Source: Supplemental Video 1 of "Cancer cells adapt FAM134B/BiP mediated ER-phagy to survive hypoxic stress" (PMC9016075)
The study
The authors expose cultured human cancer cells, mainly the MCF-7 breast cancer line, to hypoxia, either in 1% oxygen or chemically with cobalt chloride (CoCl2), and study endoplasmic reticulum stress, autophagy and cell growth.

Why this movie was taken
Videos 1 and 2 are cited together as a time-lapse comparison of MCF-7 cells with 500 µM CoCl2 and untreated (normoxic) cells. The caption does not say which condition is in this file, so the treatment is unsure. It is a single greyscale transmitted-light field with no fluorescent marker and no labels. Cells were seeded at 20,000 per well in an 8-well chamber slide and, a day later, treated and imaged on a CellVoyager CV1000 system. The methods give one image every 20 min over 24 h; the file has 70 frames. There is no printed clock or scale bar.

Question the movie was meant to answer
How do the number, shape and behaviour of MCF-7 cells in this condition change, if at all, over about a day, for comparison with the other condition?

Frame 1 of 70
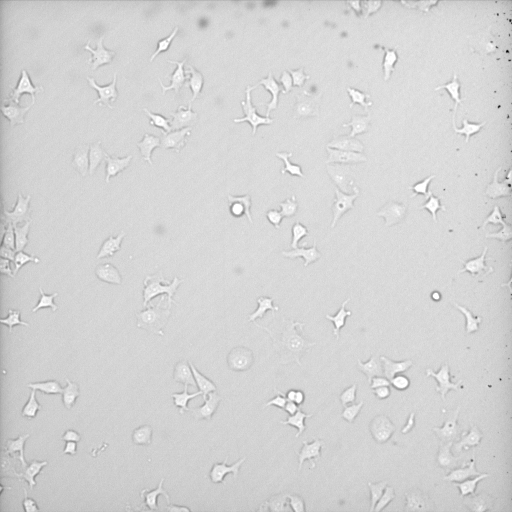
MCF-7 breast cancer cells are epithelial: they grip the substrate through integrin adhesions, spread by actin-driven protrusion, and usually grow into E-cadherin-joined islands, doubling in roughly a day or more. Oxygen normally lets prolyl hydroxylases mark HIF-1α for destruction. CoCl2 blocks these enzymes, so HIF-1α accumulates and a hypoxia-like programme starts, and at high dose cobalt also adds oxidative and protein-folding stress. The experiment asks whether cells in this condition keep dividing, stop, or die. The file could be the treated or the untreated well, and HIF, ER stress and autophagy are not visible without markers.

At the outset the population is sparse, attached and mostly alive-looking, about a day after seeding. Roughly a hundred cells stand alone or in groups of two to five, with bare substrate between them. Many are angular with several tapering processes, while others lie so thin and flat that nuclei and nucleoli show through. Contrast here comes from thickness and refraction, so the brightest cells are the rounded ones. Two bright rounded cells pressed together in the lower-middle cluster are probably sisters finishing division. Other single bright spheres could be in mitosis or loosely attached or dying; later frames should separate these.

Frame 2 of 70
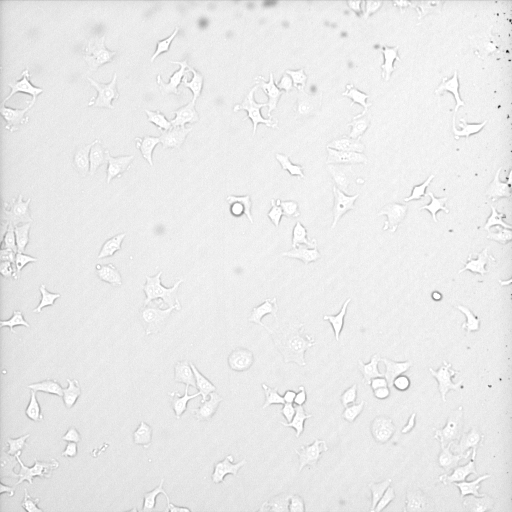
The two rounded cells in the lower-middle cluster are respreading, which supports the earlier reading that they are sisters leaving mitosis. Within about one frame interval (nominally 20 min) they have gone from tight, touching spheres to angular bodies that are starting to flatten and grip the substrate. After division, cortical tension falls and integrin adhesions rebuild, so daughters usually flatten over tens of minutes. At least one division has therefore been completed here, though its commitment to mitosis could predate any treatment.

The bright cell beside the nearby four-cell group has become more spherical, from a slightly oval outline. It is probably rounding for mitosis, but detachment would look similar. The small isolated sphere and the one lying against a mid-field cell hardly change.

Elsewhere, interphase cells are actively remodelling their edges: many now carry ruffled or lobed margins, and one cell has replaced several short processes with three long tapering arms. This implies working actin turnover, with little net travel. Neither treatment is excluded.

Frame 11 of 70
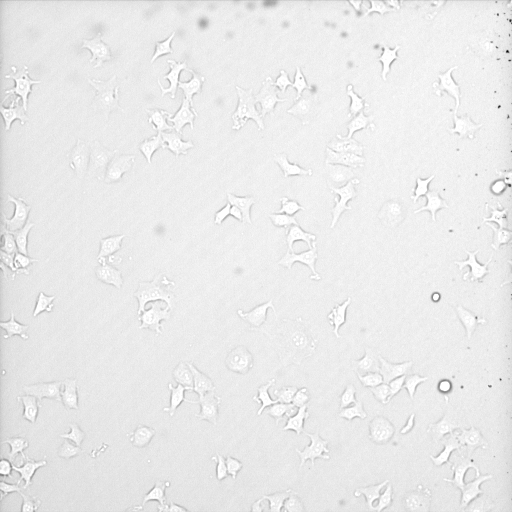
The population is still cycling: at least three cells complete division over these nominal three hours. The bright cell beside the four-cell group was indeed rounding for mitosis, since it split within one frame interval and its daughters flattened into that island. The sphere against the mid-field cell, unresolved before, was also mitotic: it stayed round for about an hour or more, probably while the spindle attached its chromosomes, then gave two angular daughters. A third cell, low in the field, rounded from a spread shape, divided and began respreading, all within about two hours.

Another spread cell, near the first island, has now retracted its ruffled margins and become a sphere, and one at the right edge has also rounded. Both are probably entering mitosis. The small isolated sphere never spreads or divides, so it is more likely dead or unattached.

Daughters remain beside neighbours, so islands grow partly by division. I see no clear death. Cobalt is not excluded: its effects could take hours, and cells already in late G2 might still divide.

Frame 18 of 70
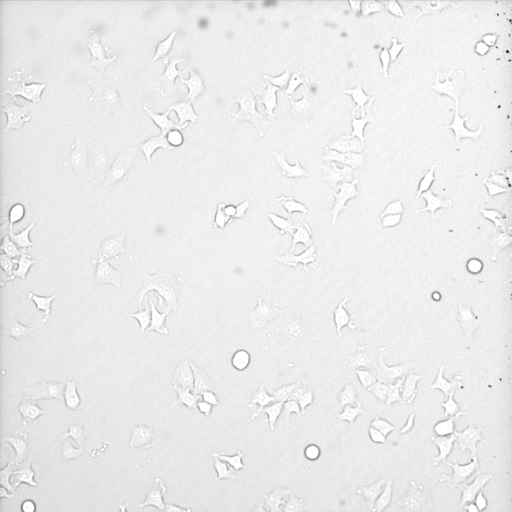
The population is dividing steadily: about a dozen divisions finish in about 2 h 20 min among roughly a hundred cells. The two cells I suspected, near the first island and at the right edge, were indeed mitotic; each split within one frame interval, and their daughters respread.

Mitosis follows a regular course. Even the thin, flat cells right of centre and low in the field pulled into spheres and split, leaving paired daughters, so their flatness was an interphase shape, not permanent arrest. Rounding to separation often took about an hour or less, suggesting that spindle assembly and cytokinesis were not held up. Daughters then flattened, usually beside each other.

About half a dozen cells are now newly rounded, including the large flat cell left of centre, so mitotic entry continues. The small isolated sphere remains inert, and I see no clear blebbing or fragmentation. Sustained division makes an early block to mitotic entry unlikely here, but it does not name the well: cells in the companion recording also keep dividing, and in other work 100-300 µM cobalt restrained MCF-7 growth over days, with marked death only at 1 mM or more [PMC6091074].

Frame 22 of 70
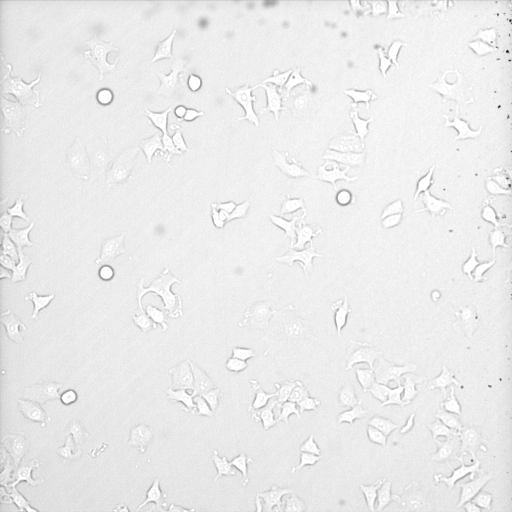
The population keeps dividing without obvious slowing: at least seven cells finish division in this nominal 80 minutes, including most of those that were rounded at the start. Their daughters lost their round shape within one or two intervals, so cortical relaxation and re-adhesion still work promptly. In the upper-left group, one mother divided while its neighbour was rounding, and that neighbour split about 40 minutes later, arguing against a spindle-checkpoint delay in this cell.

Five more cells have rounded. Two were very flat, with visible nuclei, one interval before they became spheres, so fast adhesion disassembly and cortical contraction probably drive entry into mitosis. The squared-off sphere in the lower left may be starting anaphase.

The small isolated sphere, previously inert, elongates, pushes out a second lobe and within about an hour loses most of its refractility, leaving a pale remnant. Its membrane has probably ruptured. Since it never spread, it was probably dying or dead before filming and says little about this condition. No attached cell clearly dies.

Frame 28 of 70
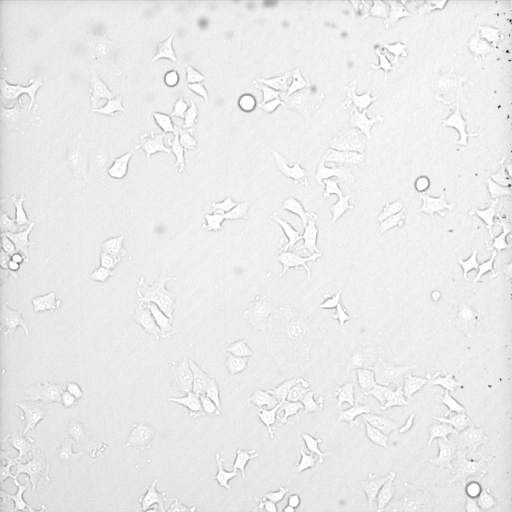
The population is still cycling with no visible slowing: at least eight cells divide in these nominal two hours, including all the isolated spheres seen at the start. The squared-off sphere in the lower left was indeed close to anaphase, since it split within one interval.

Some mitoses can be followed from start to finish. The spindle-shaped cell right of centre rounds within one interval, splits about 40 minutes later, and its daughters are already angular and process-bearing. A cell in the upper-middle island goes from spread to divided in about 40 minutes, and its daughters stay in the island. Such short rounded phases suggest the spindle checkpoint is satisfied promptly. That island's neighbour has since rounded and remains undivided.

Three more cells have just rounded, and a flat cell left of centre has contracted into a teardrop on a thin tail, probably beginning the same process.

The former small sphere right of centre persists as a pale, round remnant. It neither regains its refractility nor spreads, which supports lysis over late attachment. I see no attached cell die.

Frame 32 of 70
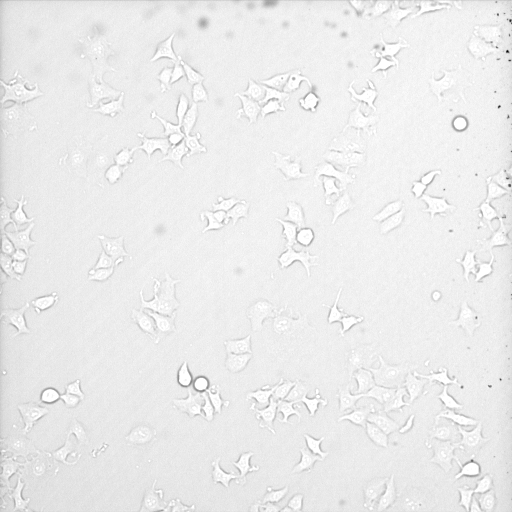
The population is still passing through mitosis at an undiminished pace: at least five cells divide in these nominal 80 minutes, and about seven more have newly rounded or are tapering toward it. The teardrop left of centre was indeed entering mitosis. It became a sphere within one interval and split about 40 minutes later, so its spindle checkpoint was probably satisfied promptly.

The sphere beside the upper-middle island also divided, and within about an hour its daughters had spread and joined that island. The island's very flat member has now contracted into a bright, lobed sphere. Near the upper right, a cell with long arms withdrew them, passing through a teardrop to a sphere in about 40 minutes; adhesion loss and cortical actomyosin tension probably drive this.

In the upper-left cluster, a rounded cell left a smaller bright body beside a newly spread cell, perhaps sisters dividing partly out of plane, although shrinkage is possible.

I see no clear death. Mitotic entry has continued for roughly ten hours, so the condition, whichever it is, has not stopped the cycle.

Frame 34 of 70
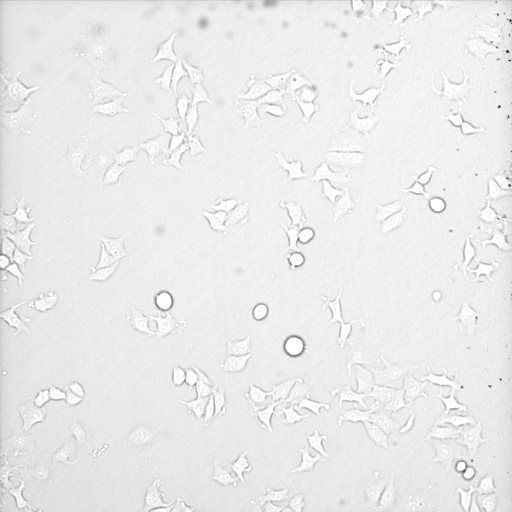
The population is in a busy phase of mitosis: six cells divide in these nominal 40 minutes, and at least six more have rounded. The teardrop beside the lower-left cluster became a sphere and then split in successive intervals, as did the tapering cell at lower right, so spindle assembly and cytokinesis still run promptly. The upper-middle island's lobed sphere also divided and its daughters are already flat, while the upper-right sphere's daughters are angular within one interval.

Two very flat neighbours near mid-field show the approach to mitosis. One drew its margin into concave arcs between arms before both became detached-looking spheres, consistent with adhesion loss and rising cortical tension. One sphere has roughly twice the volume of the other, and its flat nucleus carried about six bright nucleoli, so it is probably polyploid; despite their near-synchrony they are not obviously sisters. Left of centre, another large flat cell, which has carried two nuclei since the start, rounds in one interval. Beside the mid-field group, a mitotic sphere is now oval, perhaps elongating in anaphase.

The small bright body in the upper-left cluster has spread, favouring the daughter-cell reading over shrinkage. I see no clear death.

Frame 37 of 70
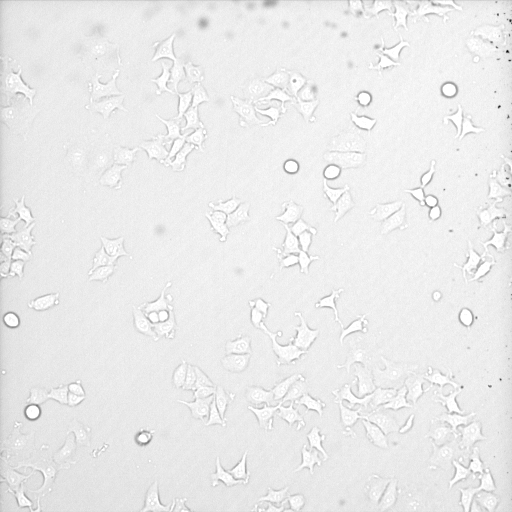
The population keeps dividing while more cells commit to mitosis. Six mothers divide in this nominal hour, and about eight cells newly round, five of them in the final interval. The oval cell beside the mid-field group was indeed finishing anaphase: it and its round neighbour both split within one interval, and their four daughters have spread into that group.

An unusually large sphere yields two large daughters that respread within about 20 minutes, while its smaller neighbour divides in the same interval into small ones, so mother size carries through to the daughters. The binucleate cell left of centre, rounded to nearly twice the usual mitotic volume, splits into three: one soon-spread cell and two small round ones, beside the same two flat neighbours as before. This is probably a tripolar division, since two nuclei usually mean doubled centrosomes. Tetraploid cells that fail to cluster them divide multipolarly [PMC11287020], and such divisions have been filmed in heated MCF-7 cells [PMC6721694].

A flat lower-left cell rounded within one interval, and its outline is now lobed. It may be blebbing during cytokinesis, dividing out of plane, or starting to die. I see no confirmed death.

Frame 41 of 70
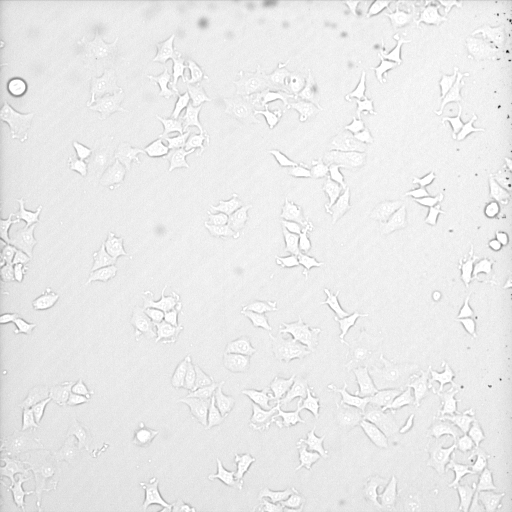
The population is dividing at its busiest pace so far, with at least ten mothers completing cytokinesis in these nominal 80 minutes. Four split in the first interval and four more in the next. The lower member of an upper-right pair goes from spread to sphere to furrowing within about 40 minutes, and both daughters are angular one interval later, so rounding, spindle assembly and re-adhesion all remain prompt.

Two dividing neighbours right of centre send out elongated daughters that line up between the flat pair and the cells below, linking once-isolated cells into a larger group, probably with new cadherin contacts.

The lobed lower-left cell divides out of plane: one interval on, a smaller sphere sits beside a spreading cell with its own protrusion. The two then overlap as a bright body on a flat skirt, so this was neither death nor, probably, failed cytokinesis.

New entries have thinned: mainly a right-edge sphere and one at upper left, whose internal bar may be its metaphase plate. I see no clear death.

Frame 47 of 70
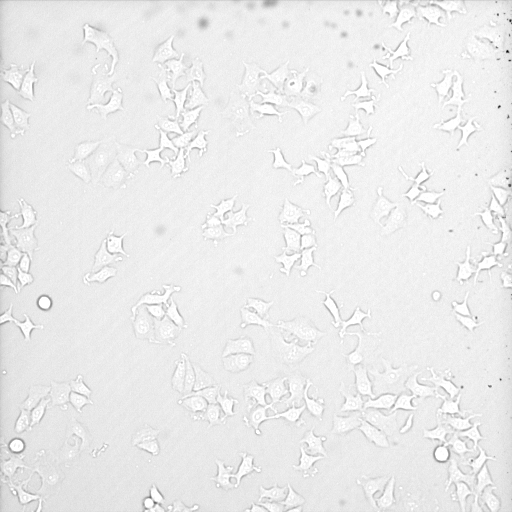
The population is still dividing, though more slowly than in the last burst: at least seven mothers finish division in these nominal two hours. The upper-left sphere split within one interval, supporting the metaphase-plate reading, and the right-edge sphere also divided.

The very flat neighbours right of centre round one interval apart, and each splits about 40 minutes after rounding; their daughters are flat within another 20 to 40 minutes. This near-synchrony suggests they are sisters. A cell beside the upper-left island rounds, divides and respreads in about an hour. The bottom-edge mother stays round for about an hour before splitting, still within the range seen here.

The formerly lobed lower-left cell has now separated into two flat daughters sharing a straight border, confirming the out-of-plane division.

Between divisions, cells keep remodelling: one upper-left flat cell has become a long, arched, polarised cell. Three more have rounded in the last two intervals. I see no clear death roughly 15 hours in.

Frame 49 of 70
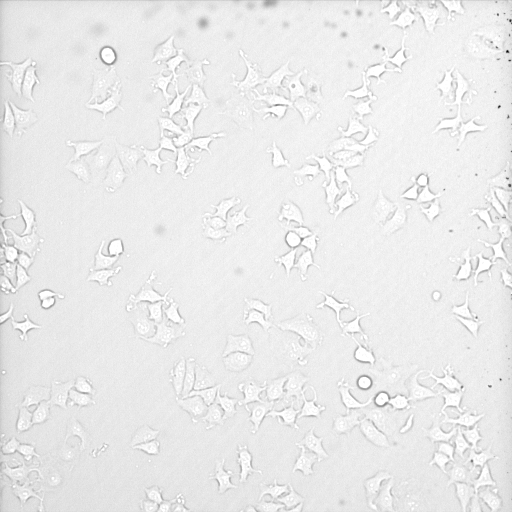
The population is entering another mitotic wave: three mothers divide in these nominal 40 minutes, while about eight cells newly round or contract toward rounding. The left-side and lower-left spheres split within one interval, as the lower-right sphere furrowed. The lower-right daughters have already spread into their island, so cytokinesis and re-adhesion remain prompt.

The long, arched upper-left cell first pulled in to a sphere on a short tail, then lost the tail. Its migratory-looking shape was therefore given up within about 20 minutes, probably through adhesion disassembly and rising cortical actomyosin tension. Two neighbours in the lower right-of-centre group also rounded, one more slowly through an oval stage, and the thin-tailed cell above them has thickened into a teardrop. Such local clustering may reflect shared ancestry, but I cannot establish it here.

I see no clear death. Renewed mitotic entry about 16 hours in makes the earlier slowdown look like ordinary fluctuation rather than arrest.

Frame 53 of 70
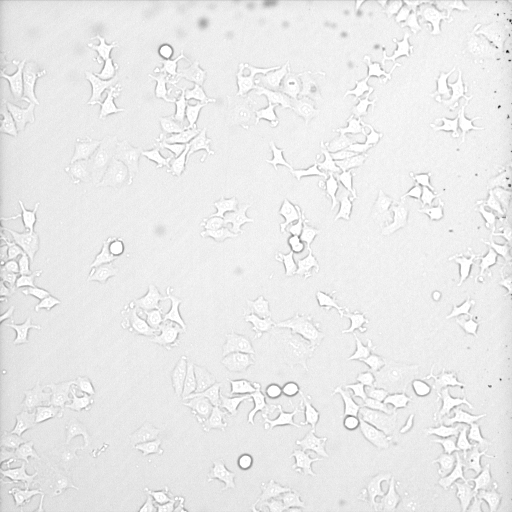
The population carries the new mitotic wave through: at least six mothers divide in these nominal 80 minutes, and about six more cells have rounded or are contracting. The arched upper-left cell and both spheres in the lower right-of-centre group split within one interval, while the teardrop above them rounds, splits and begins respreading in successive intervals. Its daughters and the pair below narrow the gap between once-separate cells, so local growth comes from division as well as movement.

The mid-field sphere is slower. It stays round for at least an hour before furrowing, and the left-of-centre sphere, rounding since before this interval began, is still undivided after an even longer time. Slower chromosome alignment is possible, but the mid-field division argues against lasting arrest.

The two touching spheres in the lower-middle island are probably not sisters: a flat neighbour appears to round one interval after the first, and each is mother-sized. I see no clear death more than 17 hours in.

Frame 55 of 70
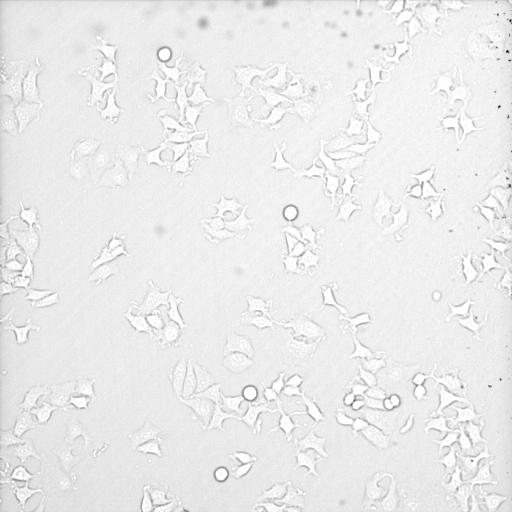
The population reaches one of its densest bursts of division: eight mothers split in these nominal 40 minutes. The slow left-of-centre sphere is among them, and its daughters flatten one interval later, so its long round phase was a delay and not an arrest. Each touching lower-middle sphere gives its own pair, confirming that they were two mothers and not sisters.

Two cells in the lower right-of-centre group go from spread to rounded to paired bodies in successive intervals, implying rapid chromosome alignment and spindle-checkpoint release. The oval cell to their right first became a sphere, then divided, so it was probably still rounding before.

Three more cells have newly rounded: one atop the mid-field island, one in the lower-middle island and one beside fresh daughters near the bottom. The mid-field daughters are now angular and packed among neighbours, enlarging that island. The upper-left sphere remains undivided. With no clear death about 18 hours in, a lasting cell-cycle arrest is not seen in this well.

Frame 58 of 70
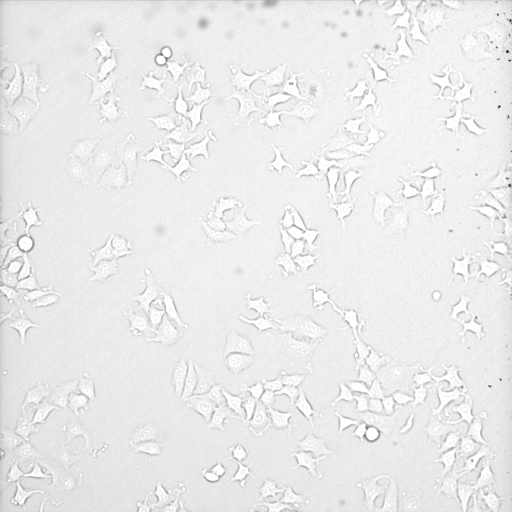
The population clears its remaining mitoses while few cells enter new ones: all four spheres present at the start divide in this nominal hour, but only two cells newly round. The mid-field and lower-middle mothers split first, the bottom one follows, and the slow upper-left sphere divides last, so its long round phase was again a delay rather than an arrest. The bottom daughters are already angular one interval later. In the lower right-of-centre group, a flat cell thickens into an oval and then a sphere, and a left-edge cell rounds within one interval; both are probably entering mitosis.

Daughters of the earlier burst have flattened against one another and bridged the gap to the right-hand group, probably strengthening the join through new cadherin contacts. Above them, cells stay linked by thin processes as their bodies shift.

The dip in entry probably follows the burst and is too brief to suggest arrest. I see no clear death about 19 hours in.

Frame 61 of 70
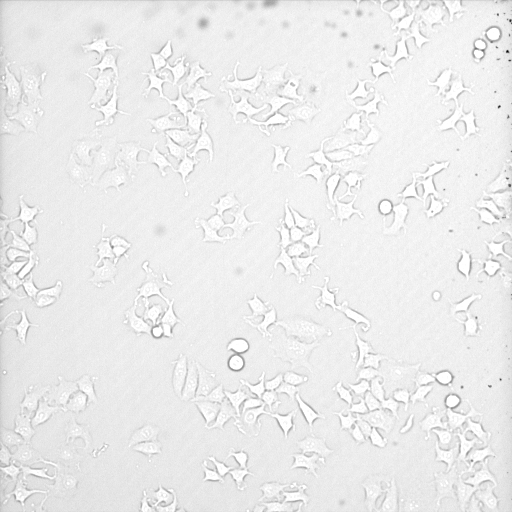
The population has begun another mitotic wave, confirming that the last dip in entry was temporary: four mothers divide in this nominal hour, and about eight cells newly round, most in the final interval. The left-edge sphere splits first and its daughters soon flatten; the sphere in the lower right-of-centre group probably divides too. In the left-of-centre island, a cell rounds in one interval and splits about 40 minutes later, so spindle assembly remains prompt.

Cells born during this recording now re-enter mitosis. The straight-bordered pair near mid-field are sisters, left by the large mother that split about 14 hours ago and side by side ever since; they round within about one interval of each other, losing their shared flat border. Their cycles have stayed in step through a whole interphase. At upper right, one very flat neighbour contracts, rounds and divides as the other becomes a sphere, perhaps for the same reason.

The thin link between the cell chain and the group below has stretched and apparently parted, so some contacts are transient. I see no clear death about 20 hours in.

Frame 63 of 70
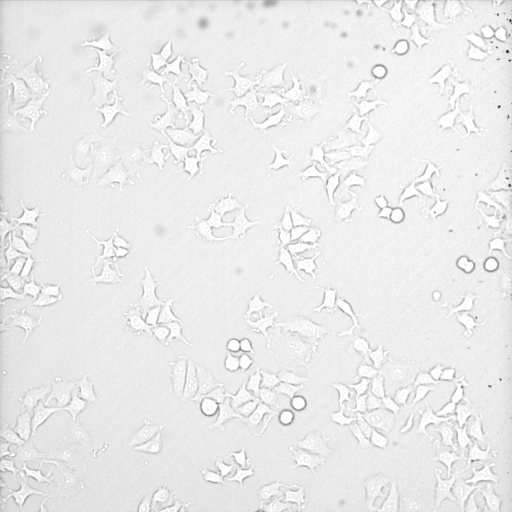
The population turns its latest wave of rounding into division while fresh cells enter mitosis: six mothers split in these nominal 40 minutes, and a seventh is furrowing. The straight-bordered sisters near mid-field divide one interval apart, about 14 hours after their own birth; their four daughters are still rounded. Right of centre, a flat cell withdraws into a crescent and then a sphere as its rounded neighbour divides. These two are also sisters born during the recording, about 16 hours ago. Growth here therefore includes a second generation, with sister cycles closely matched. The two lower-right spheres also split in successive intervals.

The furrowing cell, near the right edge, goes from spindle-shaped to sphere to dumbbell within about 40 minutes, so chromosome alignment and checkpoint release were prompt.

Seven undivided spheres now stand ready, including two in the upper-right chain, one near the right edge and three around the lower-middle island. The parted chain briefly touches the group below, then separates again, so such contacts are exploratory. I see no clear death about 21 hours in.

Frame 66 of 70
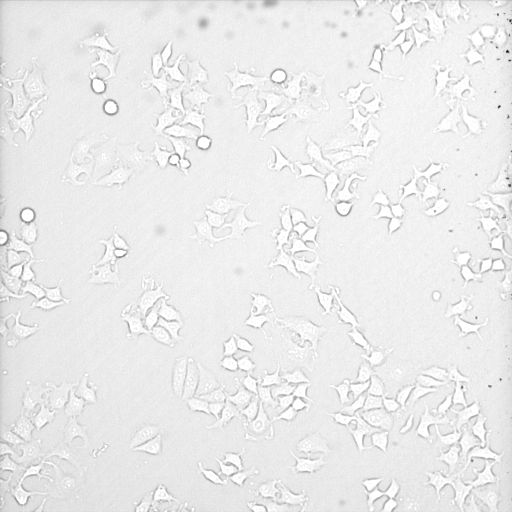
The population converts its whole reserve of rounded cells into daughters: all seven undivided spheres split in this nominal hour, the furrowing cell finishes, and at least three more mothers go from spread to divided. The second of the sisters right of centre divides about 40 minutes after the first. The flat neighbours at the bottom edge round together within one interval, and 40 minutes later four angular daughters are gripping the substrate. A cell in the upper-left island contracts, becomes a sphere and splits in successive intervals, so its spindle checkpoint was probably satisfied quickly.

About seven other cells have newly rounded, two at the left edge and two in the upper-left column. The column pair appear to be sisters from a mother that split about 14 hours ago, and round one interval apart. A thin strand still tethers them, probably a retraction fibre, which in other cells preserves adhesion and guides spindle orientation.

The parted chain has rejoined the group below and stays connected, so repeated contact can become a more lasting link. I see no clear death nearly 22 hours in.

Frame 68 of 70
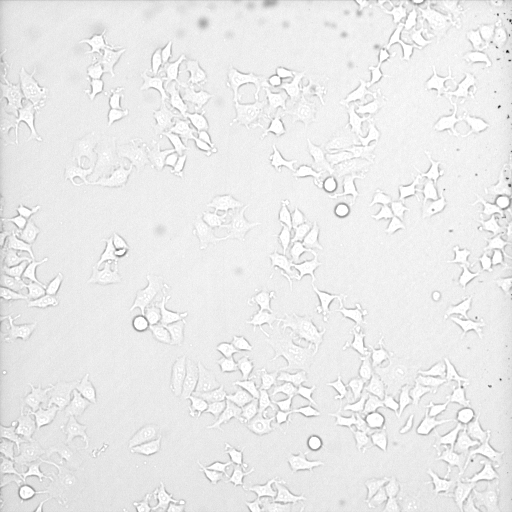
The population again divides its rounded cells while a new cohort enters mitosis. In these nominal 40 minutes, five mothers clearly split: both cells of the upper-left column, one in the upper-left island, one at upper left edge and the upper-middle sphere. The left-edge neighbour probably divides too. The lower column cell goes from sphere to angular daughters within one interval. Both column mothers divide roughly along the line of the strand that tethered them, which fits fibre-guided spindle orientation, though two cases cannot establish it.

About nine cells are now rounded and undivided. Two neighbours right of centre completed rounding within the same interval. A very flat cell in the lower right-of-centre group became a sphere in one interval, while a lower-left cell contracted onto a thin tail.

Not every daughter thrives. One of the pair left by the slow left-of-centre mother has stopped spreading and is condensing into a small, dark-rimmed half-disc against its flat sister; it may be starting to die. Recent daughters at upper right have spread into a bridge between the corner group and the cells below.

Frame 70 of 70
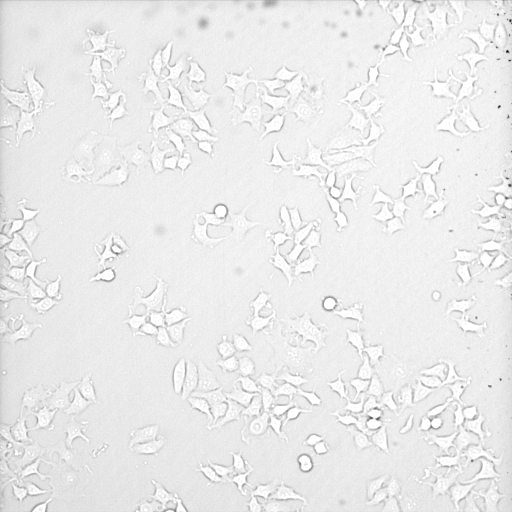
The population is still proliferating as the recording ends: nine mothers divide in these nominal 40 minutes and a tenth is furrowing. The two neighbours right of centre that rounded together also split together, and within 20 minutes their daughters had elongated into a chain. The left-of-centre sphere and the tailed lower-left cell divided in the same interval. Five more followed, including the large sphere in the lower right-of-centre group. Its spread neighbour went from flat to sphere to two daughters in about 40 minutes, so the spindle checkpoint was probably satisfied promptly.

New entry continues: the chain's end cell and a mid-field island cell are round, and a left-of-centre cell has contracted into a teardrop. The condensing daughter of the slow mother above it has shrunk further into a small refractile bead, the one probable death of an attached cell; its mother's delayed mitosis may have left it damaged.

Over about 23 hours, roughly a hundred cells have become about two hundred or more, enlarging and linking islands mainly through division. No sustained arrest or wave of death appears. HIF, ER stress and autophagy remain unseen.

